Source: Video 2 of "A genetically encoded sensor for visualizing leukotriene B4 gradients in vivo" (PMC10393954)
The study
The authors build GEM-LTB4, a green sensor made from the human LTB4 receptor BLT1 and circularly permuted EGFP, designed to brighten when it binds extracellular LTB4. They test it in cultured cells and zebrafish.

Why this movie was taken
To try the sensor with living neutrophils. HEK293A cells stably express GEM-LTB4 or GEM-LTB4mut (R156A, a non-binding control). Unlabelled mouse bone-marrow neutrophils are added on top and stimulated with 2 µM fMLP; 100 nM LTB4 is added near the end. Spinning-disk confocal. Part a: GEM-LTB4 above, GEM-LTB4mut below; green sensor left, brightfield right; bar 100 µm. Part b: closer view of GEM-LTB4 cells, probably with fewer neutrophils (inferred); raw green left, pseudocolour ΔF/F0 (change from baseline) middle, brightfield right; bar 10 µm. Printed clock, apparently min:s, starts at 00:00 in part a and reads 17:45 at the end of part b; the parts are separate recordings. Additions are labelled. A white asterisk in part a is unexplained.

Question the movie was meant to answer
Does sensor fluorescence change after neutrophils and fMLP are added, and if so when and where, in sensor versus control cells?

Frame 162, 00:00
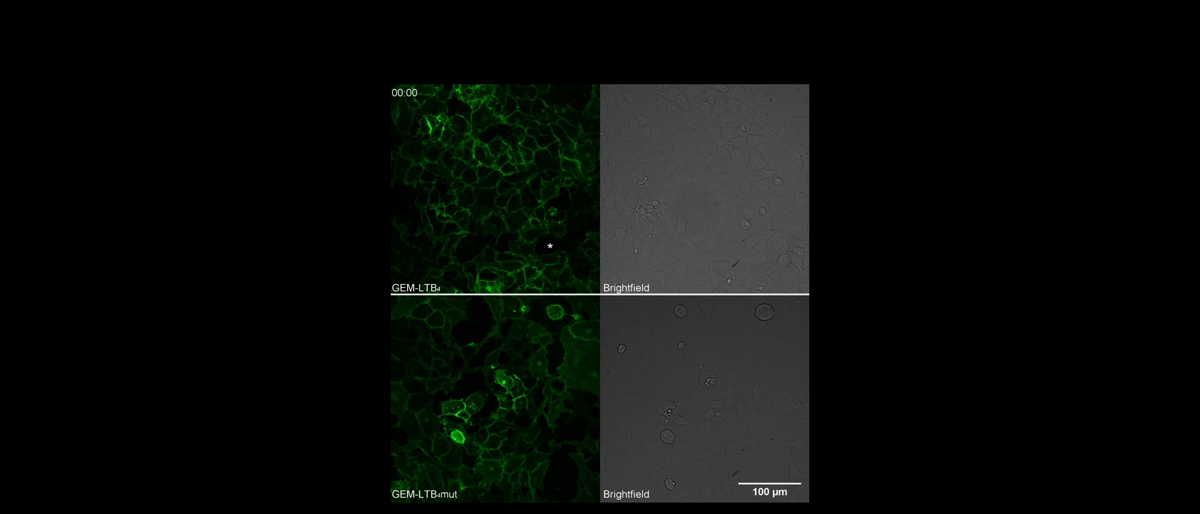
HEK293A cells serve here as a reporting lawn: their plasma membranes carry GEM-LTB4, in which ligand binding to BLT1 should reshape the circularly permuted EGFP and brighten it. HEK cells are not expected to make much LTB4, so the source should be the neutrophils. In neutrophils generally, fMLP acts through formyl peptide receptors to raise calcium; cPLA2 then frees arachidonic acid, 5-lipoxygenase with FLAP makes LTA4, and LTA4 hydrolase converts it to LTB4, which leaves the cell and recruits and activates neighbours. The experiment asks whether that released LTB4 reaches the HEK membranes at detectable levels. The R156A cells, which should not bind it, control for brightening caused by pH, focus or cell contact.

The lawn is now at baseline. Both sensors outline cell borders, so much of each protein has reached the surface, and this resting glow reflects expression and basal brightness rather than LTB4. Expression varies, especially in the mutant lawn, where a few cells far outshine their neighbours. Neutrophils do not appear to have been added: brightfield shows no dense layer of small round cells, and the largest round bodies over the mutant lawn, some outlined by sensor, are probably rounded HEK cells. Gaps in the lawn contain no visible sensor cells and cannot report LTB4.

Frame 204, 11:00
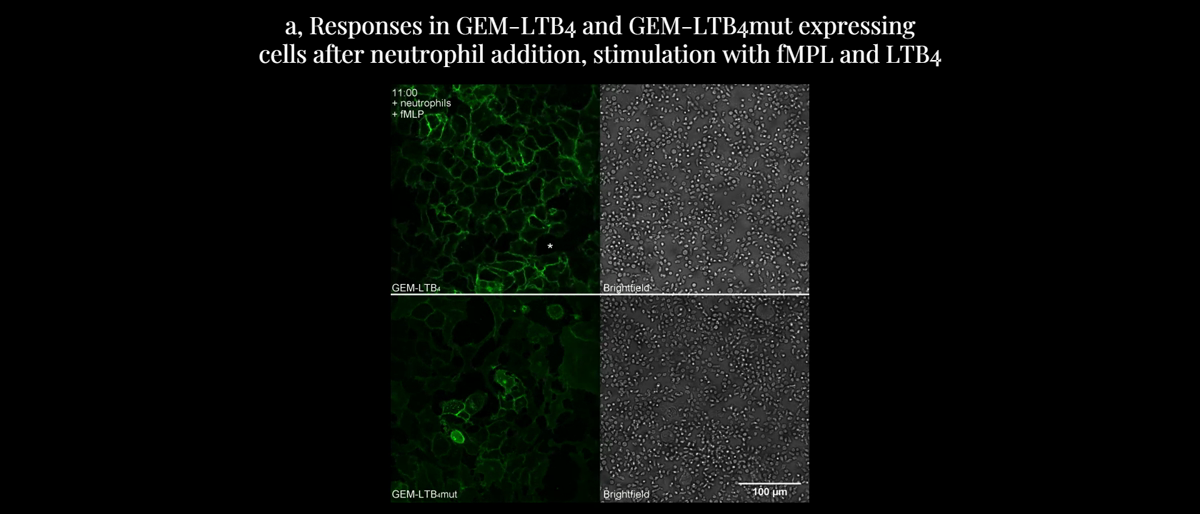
The neutrophils have settled onto both lawns and are probably now releasing LTB4, which the GEM-LTB4 cells report in a spreading pattern. Both additions are labelled at 02:00, when the first small round cells arrive; they accumulate until they nearly carpet the lawn. Some are elongated by 07:20 and roughly two in five by 11:00, consistent with fMLP-driven actin polarisation.

Both sensors are steady until the additions, then dim: by 05:20 GEM-LTB4 has lost about 12% and the mutant about 22%. Because the mutant dims too, this is not loss of LTB4 binding; its onset points to focus or the added fluid more than steady bleaching. The lawns then diverge. GEM-LTB4 turns upward at about 06:00, regains baseline near 09:00 and is about 16% above it at 11:00, while the mutant sits 25% below. That argues for ligand binding over a shared artefact.

The rise starts near the asterisk, which may mark its origin: membranes within 60 µm regain baseline at 08:00, those beyond 180 µm at about 11:00. Neutrophils are similarly dense across the lawn, so local crowding is not the obvious cause. Free LTB4 should diffuse this far within about a minute, so rising release, neutrophil relay, uneven fMLP arrival or exosome-borne LTB4, proposed in other work (PMC8262914), could set the pace. The frames cannot separate fMLP from growing neutrophil number.

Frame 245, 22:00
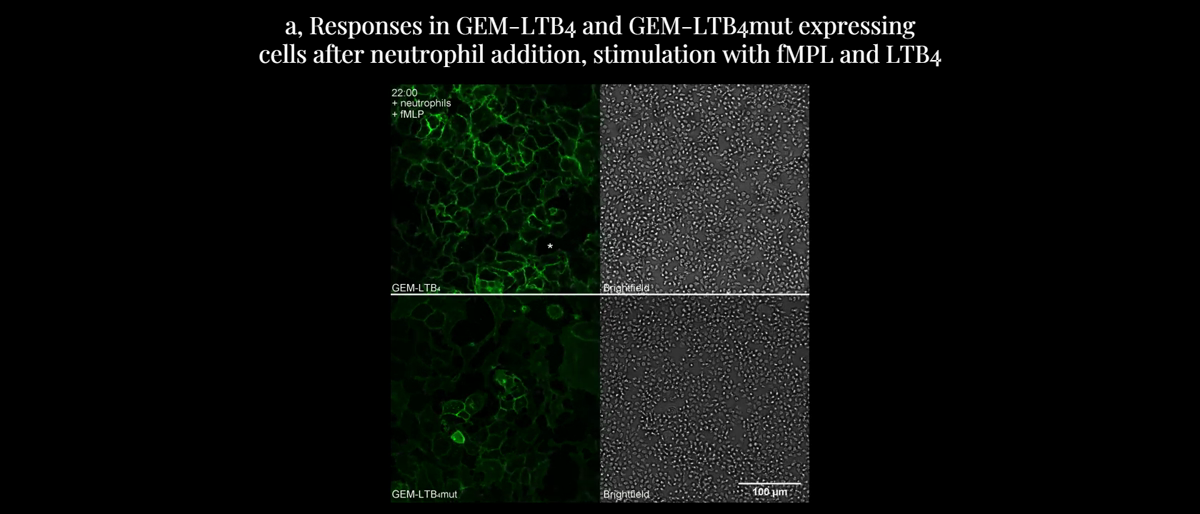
The GEM-LTB4 cells keep brightening after 11:00 and then reach a plateau: their membranes go from about 16% above baseline to 27% by 15:20 and 29% by 18:20, then hold to 22:00, while the mutant lawn drifts slightly down. The spread across the lawn evens out, as the late-starting region catches up. LTB4 around the cells has probably settled near a balance, with release matched by dilution into the medium and by breakdown; neutrophils in general convert LTB4 to its ω-hydroxylated form (PMC11201259). Near-saturation of the sensor is another possibility, which the coming 100 nM LTB4 will test. Slow unbinding that outlasts release is less likely: in a companion recording without neutrophils, a BLT1 antagonist removes most of the LTB4 signal within about a minute.

Neutrophils over the sensor lawn increase by about a fifth from 11:00 to 18:20, filling many gaps, then level off at about the time the signal does. Cell number may therefore help set the LTB4 level, although crowding makes late arrivals harder to count. Nearly half the neutrophils are elongated, so they are still polarised, but they spread across the lawn without an obvious swarm, as expected if LTB4 and fMLP offer no strong local gradient.

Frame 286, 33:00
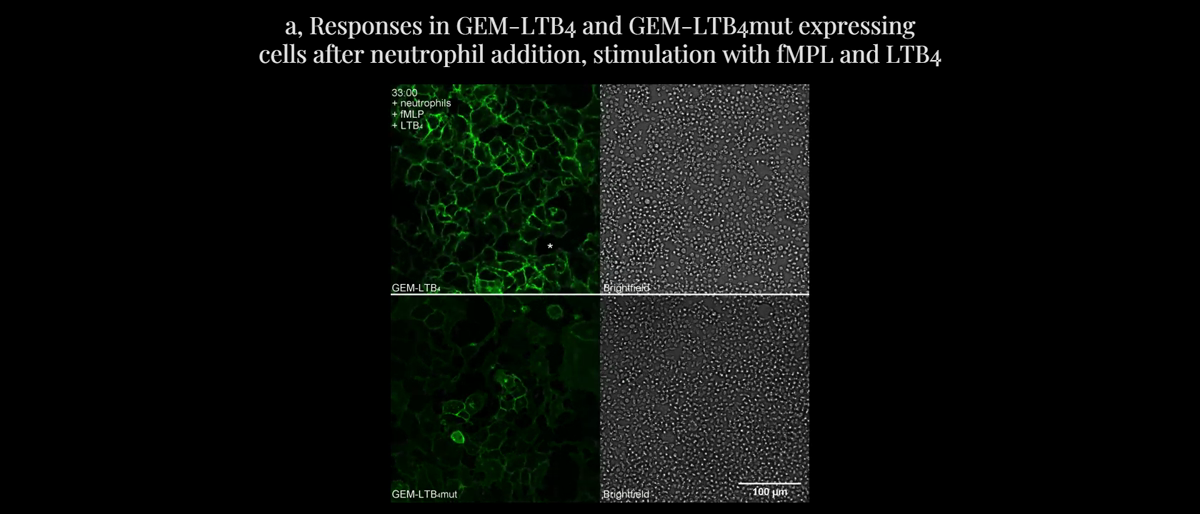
The GEM-LTB4 cells still had unoccupied sensor, which the added LTB4 now fills. Their membranes hold a nearly steady plateau from 22:00 to 31:40, then brighten across the whole lawn by about 17% in the first frame carrying the LTB4 label, at 32:00, and by about 21% by 33:00. The mutant cells show no rise, which argues for binding through the BLT1 pocket rather than a disturbance from adding fluid.

Full saturation therefore does not explain the plateau: the neutrophils had kept LTB4 at a submaximal level, probably by balancing release against loss. In a companion recording without neutrophils, 1 nM LTB4 has little effect, 10 nM brightens this sensor by about a fifth and 100 nM by about 60%, so the plateau probably reflects a level in the nanomolar range above 1 nM, though cells and settings differ. Most of the new step appears within 20 seconds and everywhere at once, whereas the earlier rise took minutes and spread, so that slow climb followed LTB4 build-up and spread more than sensor lag, though a higher dose also binds faster.

Neutrophils still cover both lawns. Over the sensor lawn the elongated share falls from about half to about a third by 32:40 and is only starting to recover at 33:00; the dip over the mutant lawn is smaller. Gaps shift in the same moment, so displaced fluid or focus may contribute, as may uniform LTB4 acting on polarity.

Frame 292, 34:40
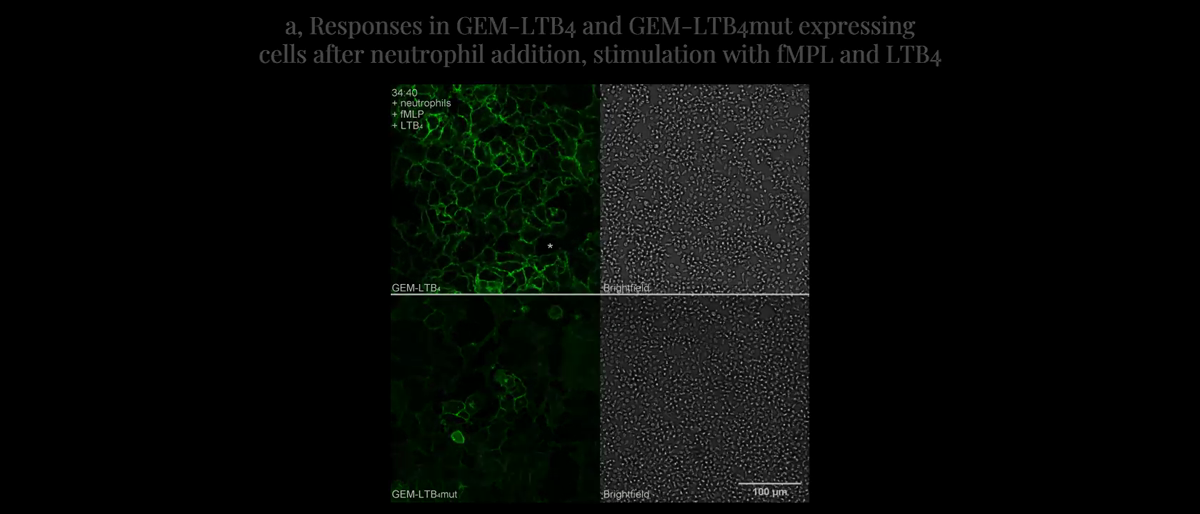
The neutrophils have polarised again after the LTB4 addition. Over the sensor lawn, the elongated share is back to about half by 33:40 and stays there to 34:20. The earlier rounding was therefore transient, not a lasting loss of polarity or viability. In Dictyostelium, a sudden uniform rise in attractant drives a brief burst of actin around the cell edge, then a second phase linked to pseudopod extension, all within about half a minute (PMC3795335). Neutrophils carry their own BLT1, so something similar could happen here, but recovery from the fluid disturbance would look much the same, and cells over the mutant lawn, given the same LTB4, rounded less. The cells regroup loosely, without an obvious swarm.

The GEM-LTB4 membranes show no further rise and lose only about 3% from 33:00 to 34:20, a drift the mutant lawn nearly shares, before the closing fade dims every panel. Binding has thus probably neared a new, higher balance, although saturation at this dose remains untested. The mutant lawn still shows no delayed response, which strengthens the case for specific binding.

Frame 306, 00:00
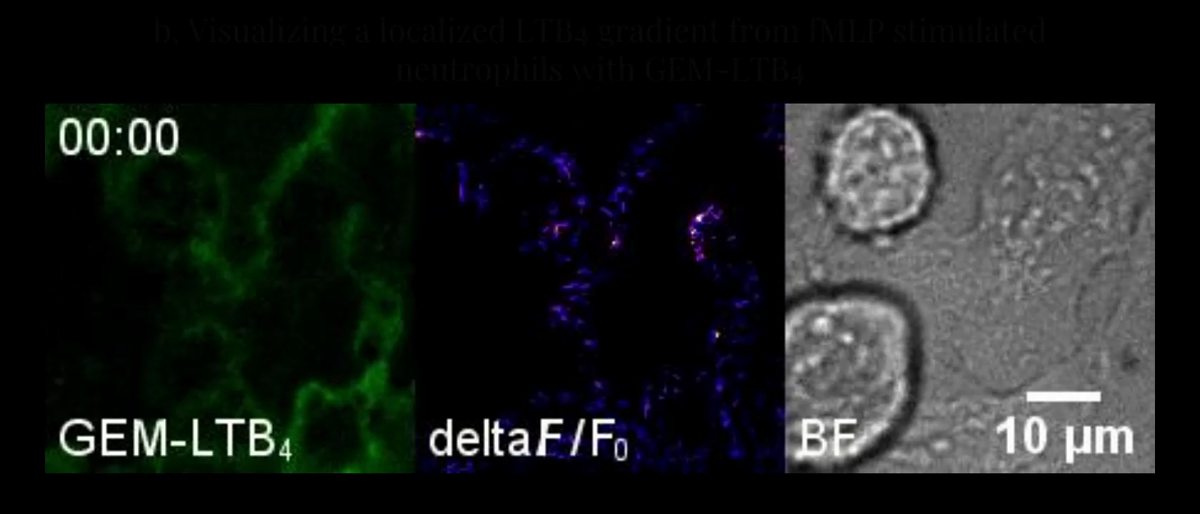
The GEM-LTB4 cells in this new recording are at baseline, now seen a few at a time, so the question shifts from whether LTB4 reaches the lawn to where it is highest. The sensor outlines neighbouring HEK cells unevenly, with more on some borders. No addition is labelled and no clear neutrophil is visible: the two round bodies are about 14 µm and at least 17 µm across, large for mouse neutrophils, so they are probably rounded HEK cells.

The ΔF/F0 signal is scattered specks along membranes, with one small cluster on a single border. Without a visible source, this is probably noise or slight membrane movement rather than LTB4.

A small molecule like LTB4 should diffuse across this field within seconds, so a lasting local gradient would need continued release from a nearby cell, fading with distance. No mutant lawn is shown here, so membrane movement or neutrophil contact will be harder to exclude.

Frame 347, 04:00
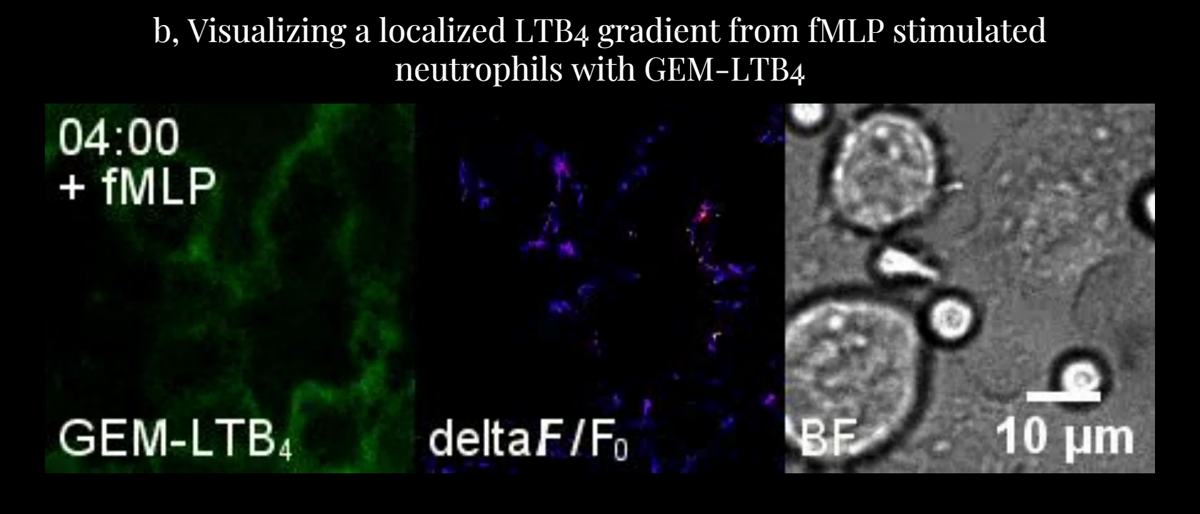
The first neutrophils have landed among the GEM-LTB4 cells and at least one is responding, but any LTB4 it releases has not yet produced a local signal. The fMLP label is on at 00:15, when the first blurred small cells drift through, and a round cell about 6 µm across has settled by 01:00. Their size supports reading the two much larger bodies as rounded HEK cells.

The neutrophil between those HEK cells is round at 01:15, lobed by 01:30, throws out irregular protrusions by 02:00, and is a tapered wedge at 04:00. fMLP probably drives actin assembly all around the cortex first, then confines it to one front, though adhesion could contribute. A second neutrophil lands beside the larger HEK cell at 02:45 and stays round, as does the one settled since 01:00; later arrival may explain the second, but not the first, so responsiveness varies.

ΔF/F0 remains on borders already speckled at baseline, and membrane beside the wedge-shaped neutrophil is no brighter at 04:00 than before it arrived. A neutrophil can therefore polarise and sit near sensor membrane for nearly three minutes without lighting it, which argues against contact or shape change as the trigger. Synthesis may lag behind shape change, or release may still be below detection.

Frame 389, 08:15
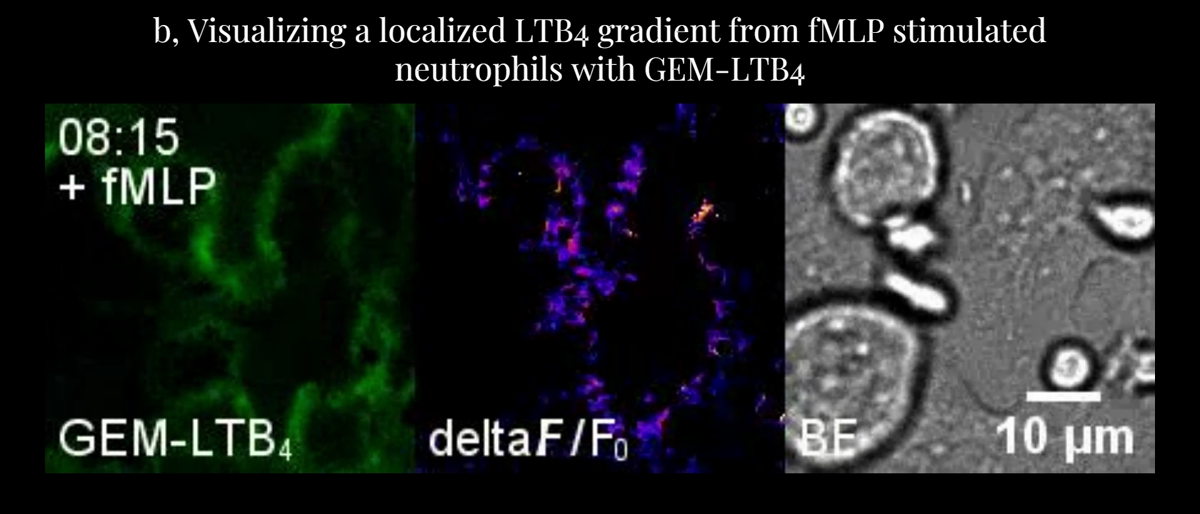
The neutrophils between the two rounded HEK cells have probably begun releasing LTB4, giving the first convincing local sensor response. ΔF/F0 is flat to 04:45, appears at 05:00 on membrane lying between the two neutrophils, and climbs to a peak near 06:00–06:45. Raw sensor brightness there reaches about 1.8 times baseline, against about 1.6 at 6–12 µm, 1.4 at 12–20 µm and only 1.1 farther out, each ring rising later than the last. That is a local gradient. LTB4 should cross this field in seconds, so the minute-scale spread probably reflects rising release or slow binding rather than a single travelling puff. By 08:15 the ΔF/F0 peak beside the neutrophils has fallen by about a third and the gradient looks shallower.

The second neutrophil first protrudes at 05:00, in the same frame as the sensor response, rounds up at 06:00, then elongates by 06:45 close to the first. A neutrophil at the field edge also turns irregular by 05:30. That fits LTB4 relay, but delayed fMLP polarisation could do the same, and either member of the pair could be the source. A round neutrophil about 17 µm from the second never polarises.

HEK borders also reshape, especially by 08:15, so movement or focus may contribute, though neither readily explains a rise graded with distance from the neutrophils.

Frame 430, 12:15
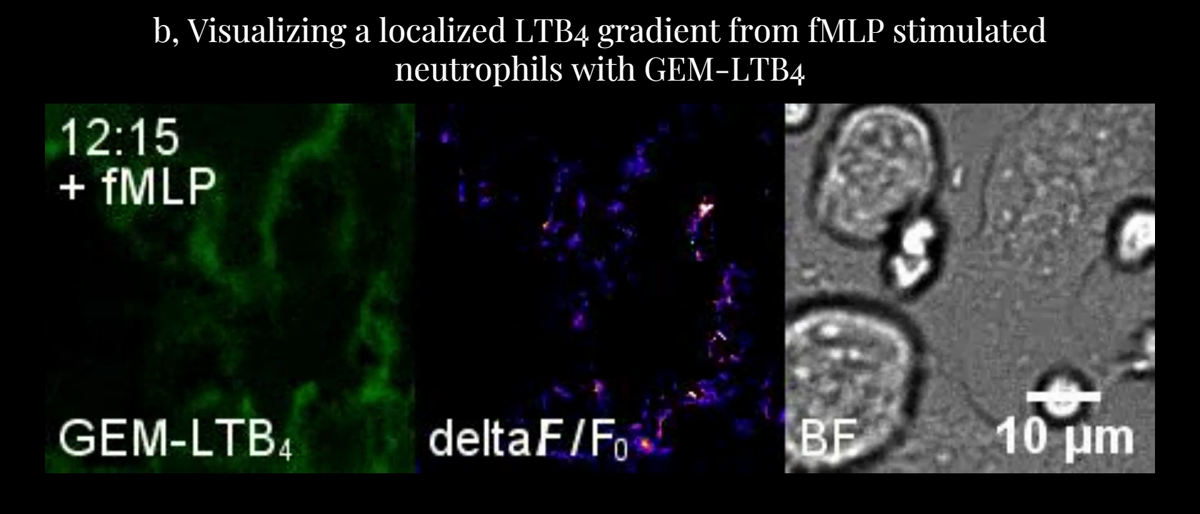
The two neutrophils between the rounded HEK cells have probably cut back LTB4 release, so the local gradient around them is fading. ΔF/F0 on nearby membranes falls steadily from 08:15, through 09:00 and 09:45, and is close to its starting level by 12:15, while raw sensor brightness there drops from about 1.7 times baseline to about 1.2. The neutrophils meanwhile make contact by 09:30 and stay together, still changing shape. Contact therefore does not brighten the sensor by itself, and motility outlasts the detectable signal.

The fading is slow compared with sensor unbinding: in a companion recording, a BLT1 antagonist clears most of an LTB4 signal within about a minute. The decline therefore probably tracks falling LTB4 around the cells, which again weakens slow unbinding as the explanation for the lawn's plateau in the first recording. HEK border movement or focus could contribute.

Raw brightness returns toward its starting level across the field rather than dropping below it, so uniform bleaching alone need not be invoked. A few distant borders keep bright ΔF/F0 spots even as average membrane brightness there falls back to baseline. Motile neutrophils come and go at that edge and may supply LTB4 there, but the brightest spot barely moves as they do, so shifted membrane remains possible. The unpolarised neutrophil stays round.

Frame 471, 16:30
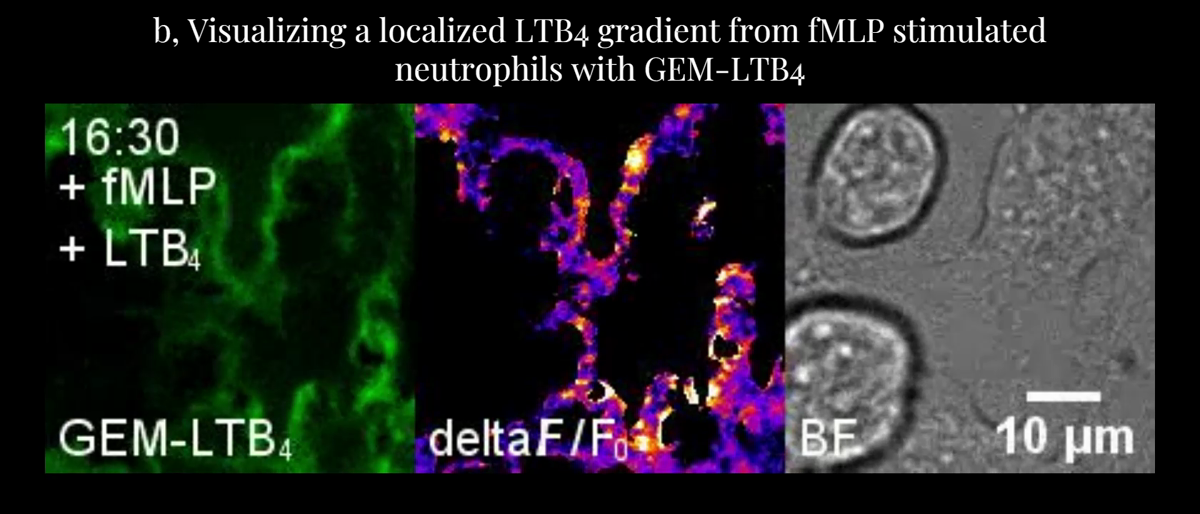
The GEM-LTB4 cells bind the added LTB4 along nearly all visible borders within one 15-second frame. ΔF/F0 is sparse through 14:30, jumps at 14:45 as the LTB4 label appears, gains slightly by 15:00 and largely holds to 16:30. Raw brightness reaches about twice baseline both near the former pair and far from it. Membrane where the earlier local signal faded responds too, so working sensor remained there, which supports falling LTB4 over bleaching or sensor loss. The response flattens what had been graded: at the earlier peak, membrane between the neutrophils had come close to this level, while distant membrane had risen only about a tenth. HEK border movement makes that comparison approximate, but the neutrophils seem to have nearly filled the sensor beside them and left most of it unoccupied elsewhere.

The paired neutrophils keep changing shape until 14:30, but every settled neutrophil, including the unpolarised one, is gone at 14:45. Fluid flow probably washed them off, since crawling could hardly clear the field in 15 seconds. The sustained signal thus needs no neutrophil contact.

ΔF/F0 is uneven even though LTB4 should now be nearly uniform, so local baseline and membrane movement shape these maps. The bright spot on the distant border outlasts the neutrophils and predates the addition, making shifted membrane its likelier cause.

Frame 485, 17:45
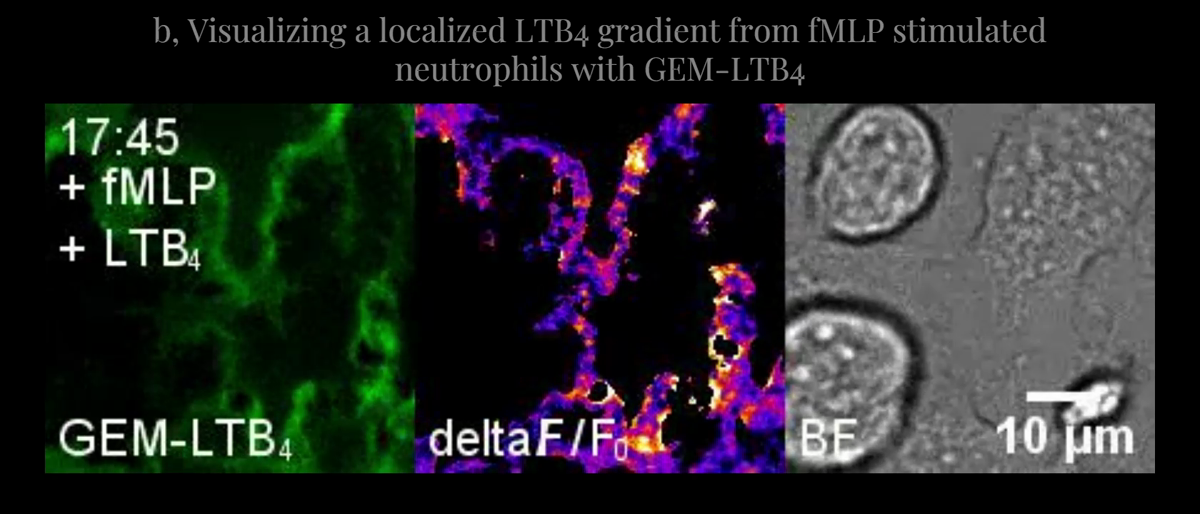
The GEM-LTB4 cells remain largely occupied by the added LTB4: ΔF/F0 persists along nearly all borders to 17:45, three minutes after the jump, with no settled neutrophils in view for most of that time. Raw sensor brightness has slipped only about 4% since 15:00, perhaps as the added ligand finishes mixing and dilutes, though bleaching or focus drift could do the same.

A small cell, probably a neutrophil, sinks back onto the lawn. It is a blurred disc at 17:15, sharpens by 17:30 and is an elongated, irregular body about 9 µm long by 17:45. Arrival from above fits resettling after fluid displacement, supporting wash-off over crawling, and is not evidence of chemotaxis. Its shape suggests it is already polarised or quickly became so.

Sensor membrane nearby does not brighten further. With 100 nM LTB4 all around, a small local release would be hard to detect, so this does not show that the cell is silent.

